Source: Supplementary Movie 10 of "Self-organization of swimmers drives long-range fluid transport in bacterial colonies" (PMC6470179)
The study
The authors film swimming cells of flagellated bacteria (Proteus mirabilis, Escherichia coli, Bacillus subtilis) at the edges of colonies and of liquid drops on agar, and ask how cells move there, singly and in crowds.

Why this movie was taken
It shows isolated cells at low density, so that single-cell behaviour can be seen without crowding. An overnight culture of B. subtilis (apparently wild-type 3610; the strain is not restated for this movie) was diluted 10^-4 in motility buffer and a 1 µl drop was placed on a 2.0% LB agar plate. Single panel, phase contrast, 20x objective, no fluorescent marker. In the matching P. mirabilis figure, the dark area at the top is bare agar outside the liquid; the dark strip at the top here is probably the same, but this is not stated for this movie. Recorded at 30 frames per s, played at 5; the printed clock runs from 0.03 to 0.67 s. Scale bar 10 µm.

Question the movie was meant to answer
How do isolated B. subtilis cells move and orient near the edge of the drop, including during and after any contact with it?

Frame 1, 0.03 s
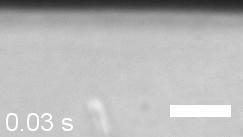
A single B. subtilis cell lies in a thin wedge of motility buffer on agar, with no close neighbours to push or steer it, so its own propulsion and the drop's boundaries should dominate its path. From other work, this rod-shaped bacterium carries many flagella over its body. Rotary motors driven by proton flow turn them, and when they spin counterclockwise the filaments bundle behind the cell and push it. Switching one or more motors loosens the bundle and lets the cell reorient or back up. Toward the rim, agar below and the air-liquid surface above converge, so a swimmer is increasingly confined and meets drag and capillary forces. The test is whether a lone cell that arrives there stops, turns along the edge, or leaves, and by what manoeuvre.

At present the cell is about 14 µm from the edge, if the dark strip is bare agar, and has not touched it. Its body, at least 5 µm long, points steeply toward the rim. Its rimward end looks brighter, but this is not good evidence of tilt in depth: in the study's matching P. mirabilis movie, cells near a rim are bright on the rimward side and dark on the inward side whatever their orientation, so the shading is probably optical. One frame cannot show its swimming direction, and the flagella are not resolved.

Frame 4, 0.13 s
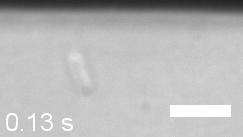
The cell is making a straight run toward the rim, with the leading pole now about 6-7 µm from the presumed edge and no contact yet. It covers roughly 8 µm in 0.10 s, or about 80 µm/s, travelling within a few degrees of its long axis, some 20° off perpendicular to the edge. Such persistence, with no stop or reorientation, fits a stable bundle pushing from the rear, though the flagella remain unseen. The speed is high for *B. subtilis*: in other work typical speeds were about 19 µm/s for liquid-grown and 31 µm/s for swarm cells (PMC7298715). Outward flow in the drop may therefore add to propulsion; the nearby speck stays put, but it could be stuck to the agar and cannot exclude this.

Individual steps vary between about 2 and 3 µm, too noisy to establish braking. The whole body is now in view, 7-8 µm long including its halo, which is long for one cell and could be an undivided pair. Its front stays bright and its rear is darker, but that shading follows the direction to the rim, so it does not show that the rod is tilted.

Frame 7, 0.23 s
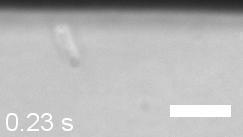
The cell is braking as it nears the rim, and almost stalls without turning. Its successive steps shrink from about 2.6 to 1.9 to 0.7 µm, or from roughly 80 to 20 µm/s. At this scale inertia is negligible, so the cell cannot be coasting; either resistance is rising or net thrust, including any carrying flow, is falling. The most likely cause is the thinning liquid, where drag grows and the surface probably presses back by capillarity once the film is about as thin as the body. Loss of thrust through motor switching is possible, but the flagella remain unseen.

The leading pole has just entered the grey band and lies about 2 µm short of the dark strip. If that band is the meniscus, mechanical contact may already have begun, but none is resolved. The body still points about 20-25° off perpendicular, with its trailing pole inward: no alignment along the edge and no reversal so far.

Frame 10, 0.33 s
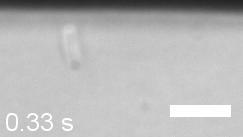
The cell has stopped advancing and is now swivelling in place about its trailing end. Its leading pole stays about 2 µm short of the dark strip but sweeps some 1.2 µm sideways along the grey band, turning the body from about 20° to about 9° off perpendicular in 0.10 s. The turn goes in one direction in every frame and is probably too large for Brownian rotation of a rod this long, so an active or capillary torque is likely.

One candidate is continued flagellar rotation: the body counter-rotates and could roll its front along the agar or liquid surface. Another is motor switching that loosens the bundle and redirects thrust. The still-unseen flagella leave this open.

The trailing pole shifts only about 0.5 µm inward, too little to call backing up, although that could be starting. So far the stalled cell has turned away from alignment with the edge, becoming more nearly head-on to it.

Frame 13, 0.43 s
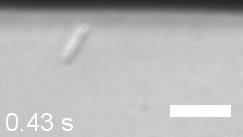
The stalled cell is spinning in place, swinging through head-on and starting to tip toward the edge on its other side. In 0.10 s the body turns about 36°, roughly three times the previous interval's rotation, from 9° on one side of perpendicular to about 27° on the other. Each step turns the same way, far beyond Brownian rotation, so a sustained torque is acting.

The leading pole slides about 2.6 µm along the rim, still about 2 µm short of the dark strip. After 0.37 s the trailing pole moves about 1.4 µm the opposite way, without retreating inward, so the pivot shifts into the body. Such a couple fits a body and bundle that counter-rotate and roll opposite ways. Its sense is informative: the cell turns to its own right, which in other work is the sense expected near a solid, no-slip surface, whereas a free air-liquid surface turns swimmers left (PMC5822344). If the view is from above, the agar is the likelier partner. A splayed bundle could also do it, but in the study's E. coli movie with labelled flagella a cell turns through head-on at the rim with its bundle still trailing, so splaying is not required. Simple deflection by the edge is unlikely, since it should have increased the original tilt.

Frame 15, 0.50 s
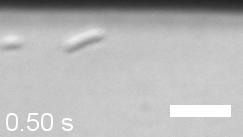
The stalled cell is turning toward alignment with the edge and probably beginning to swim along it. The body swings about 40° in the same sense in 0.07 s, to nearly 70° off perpendicular, faster than in the last interval. Its leading pole slides a little over 3 µm along the rim and falls back about 1 µm, while its trailing pole swings nearly 3 µm rimward. The cell centre also shifts about 1.7 µm, mostly along the edge, so this is no longer turning on the spot.

Opposed rolling of body and bundle could still drive the turn. Now that the cell is past head-on, though, resistance at the rim would add to it, so passive alignment, unlikely earlier, may contribute.

A second cell, nearly parallel to the edge, is new at 0.50 s, about 7 µm behind. It either swam in very fast (at least roughly 100 µm/s) or came into focus. The turn began before it appeared, and no contact is visible, so it is unlikely to be the cause.

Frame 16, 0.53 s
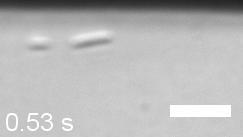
The first cell is completing its turn and swimming along the edge, led by the pole that reached the rim. Its body rotates about another 10° in the same sense, to roughly 80° off perpendicular, at about half the previous average rate. Its centre moves about 1.1 µm along the edge, near 33 µm/s, with both poles going the same way, so thrust now yields translation. Slower turning near parallel fits passive alignment by the rim or meniscus, but a weakening flagellar torque remains possible; the bundle is unseen.

The second cell advances about 4.5 µm, supporting arrival by motion rather than by coming into focus. That is some 135 µm/s, very high for *B. subtilis*, so flow may contribute, although the first cell's slower pace argues against one uniform current carrying both. The gap narrows from about 7 to 3 µm. The bodies do not touch, but the first cell's trailing flagella could occupy that space, so it is no longer safely isolated.

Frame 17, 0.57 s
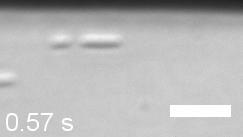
The first cell has turned parallel to the edge and now swims along it, speeding up as it goes. Its body rotates about 10° more in the same sense, as its leading pole falls back from the rim and its trailing pole moves slightly rimward. The centre advances about 1.5 µm, near 45 µm/s, still about 5 µm from the dark strip. So the cell has left the contact sideways, without backing off along its approach path.

The second cell follows at roughly 105 µm/s, possibly slower than before, narrowing the gap to about 1.5 µm without visible body contact. Flagellar or hydrodynamic coupling could help push the first cell, though its own recovering thrust is sufficient to explain the gain.

A third cell has newly entered the field about 6 µm farther inward, also nearly parallel to the edge. Its alignment so far from the rim shows that parallel orientation need not mean current contact. Flow along the edge is one alternative, but a strong current is doubtful: while the first cell was stalled, its inward, trailing end moved the opposite way along the edge instead of being swept in the direction all three cells now travel. In the matching P. mirabilis movie, cells within about 10 µm of the rim also pass in opposite directions at such speeds.

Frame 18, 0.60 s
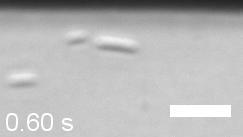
The first cell is swimming at nearly its approach speed and keeps turning past parallel, so it now heads slightly away from the rim. Its centre advances about 2.6 µm along the edge, near 80 µm/s, while its body swings about 7° inward. Passive alignment alone should stop at parallel, so this favours a sustained torque, perhaps the body and bundle counter-rotating near the agar, though the follower may be deflecting it.

The second cell slows from about 105 to 75-80 µm/s, keeping a gap of about 1.5 µm. It tips a few degrees farther rimward, opposite to the first cell. Contact with the first cell's unseen bundle or the flow around it could do this, but the second cell's body angle already varied by about 5° when it was farther behind, so ordinary wobble is as likely.

The third cell, well inward, advances about 3.4 µm, near 100 µm/s. All three travel the same way along the edge, which fits a shared turning bias; background flow is not excluded.

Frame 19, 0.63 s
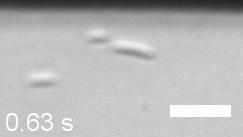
The first cell is now leaving the rim at full speed along an inward-curving path, about as fast as it arrived. Its centre advances about 2.8 µm (near 85 µm/s), with a body angle of roughly 10° and a heading of about 15° away from the edge. It turns only about 3° more in the same sense, less than in the last interval, so the torque on it is fading or is matched by other forces. The front half bends about 6-10° farther inward than the rear. It was bent the same way at 0.50 s and nearly straight at 0.57 s, so the bend comes and goes: a slightly bent rod rolling against its bundle would look like this, though an undivided pair flexing at its middle is also possible.

The second cell regains speed, near 95-100 µm/s, and swings back almost parallel. It closes to about 0.5 µm on the first cell's rimward side, where touching flagella are likely, though unseen.

The third cell holds a straight course near 100 µm/s. Turning is therefore not shared by every cell, which suits a local surface or neighbour effect; flow may still add to the common speed.

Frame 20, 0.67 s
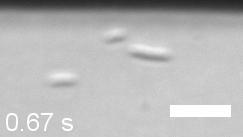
The first cell keeps swimming away from the rim, but its inward turn has stopped. Its centre moves about 2.8 µm, near 85 µm/s, on a heading about 13° inward, little changed, and its body angle is about 8°, within 2-3° of the last. What changes is its shape: the front half, bent inward before, now lies 3-7° flatter than the rear. A slightly bent rod rolling against its bundle's rotation would reverse its apparent bend like this, so the body is probably still counter-rotating; flexing of an undivided pair remains possible.

The second cell tips rimward again, by about 9°, yet advances almost parallel to the edge near 90 µm/s. With tilts that come and go in single frames, wobble explains it as well as flagellar contact does. The third cell holds near 100 µm/s.

Overall, the first cell stalled, pivoted through head-on and left led by the same pole, without reversing. Its unseen bundle leaves the cause of the pivot open, and the high speeds remain unexplained, since a strong current along the edge should have swept the stalled cell's free end.

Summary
In other work, *B. subtilis* swims by rotating a rear bundle of flagella while its body counter-rotates. At the rim of a drop, liquid thins between agar and air, so drag and capillary forces can probably oppose that thrust. Here, a lone cell about 7 µm long ran nearly straight toward the rim at about 80 µm/s (0.03-0.13 s). It slowed and stopped advancing by 0.23 s, its leading pole about 2 µm short of the presumed bare agar. It then pivoted in one direction, slowly from about 0.27 s and faster after 0.37 s, through head-on near 0.37 s and on to parallel by 0.57 s, about 110° from its approach tilt. Translation along the edge resumed around 0.50-0.53 s, and by 0.60-0.67 s the cell was back near 80-85 µm/s, heading slightly inward. Two shorter cells, first seen at 0.50 and 0.57 s, travelled the same way, nearly parallel to the edge. The flagella are unseen, so the source of the turning torque remains open. All speeds are several times those usually reported for this species (about 19-31 µm/s, PMC7298715). Flow may contribute, but a strong current along the edge is doubtful, because the stalled cell's free end moved against that direction.

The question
One isolated cell approached steeply, stalled at the rim, swivelled roughly in place, and left along the edge led by the same pole, without reversing. The halt is clear from 0.23 s, the pivot at about 0.27-0.50 s, and the departure at 0.53-0.67 s. It did not stay aligned: its path tilted about 10-15° inward, though it was still near the rim at the end. The movie answers the question partly. The sequence is plain, but only one cell is followed through contact, and contact itself is inferred from the stall. The second cell closed in from 0.50 s, so the departure was not fully isolated. The mechanism is not shown.

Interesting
1. The first cell turned to its own right through head-on, the longer way to parallel, and left with the edge on its left. A *P. mirabilis* and an *E. coli* cell in the same study's companion movies do the same. Near a solid, no-slip surface, body and bundle counter-rotation turns swimmers right, and near a free air surface left (PMC5822344), so the agar may set this handedness. Confidence is moderate for a shared bias and low for its cause, as the viewing direction is not stated. Tracking many cells around whole drops, with tracer beads, would test it.

2. The stalled cell kept its leading pole, so it may have escaped with its bundle intact, without a motor switch. The companion *E. coli* cell pivots with its labelled bundle trailing throughout. By contrast, jammed *E. coli* swarm cells can reverse by moving the bundle to the other pole, even without switching (PMC7326100). Confidence is high for the pole and low to moderate for the bundle here. Fluorescent flagella and smooth-swimming chemotaxis mutants would test this.

3. The first cell's apparent bend came and went from 0.50 s, and reversed between 0.63 and 0.67 s while its heading barely changed. This could be a bent rod rolling, a visible trace of body counter-rotation. Confidence is low at 30 frames per s; faster imaging would give the roll rate, and so show whether the motors kept turning during the stall.

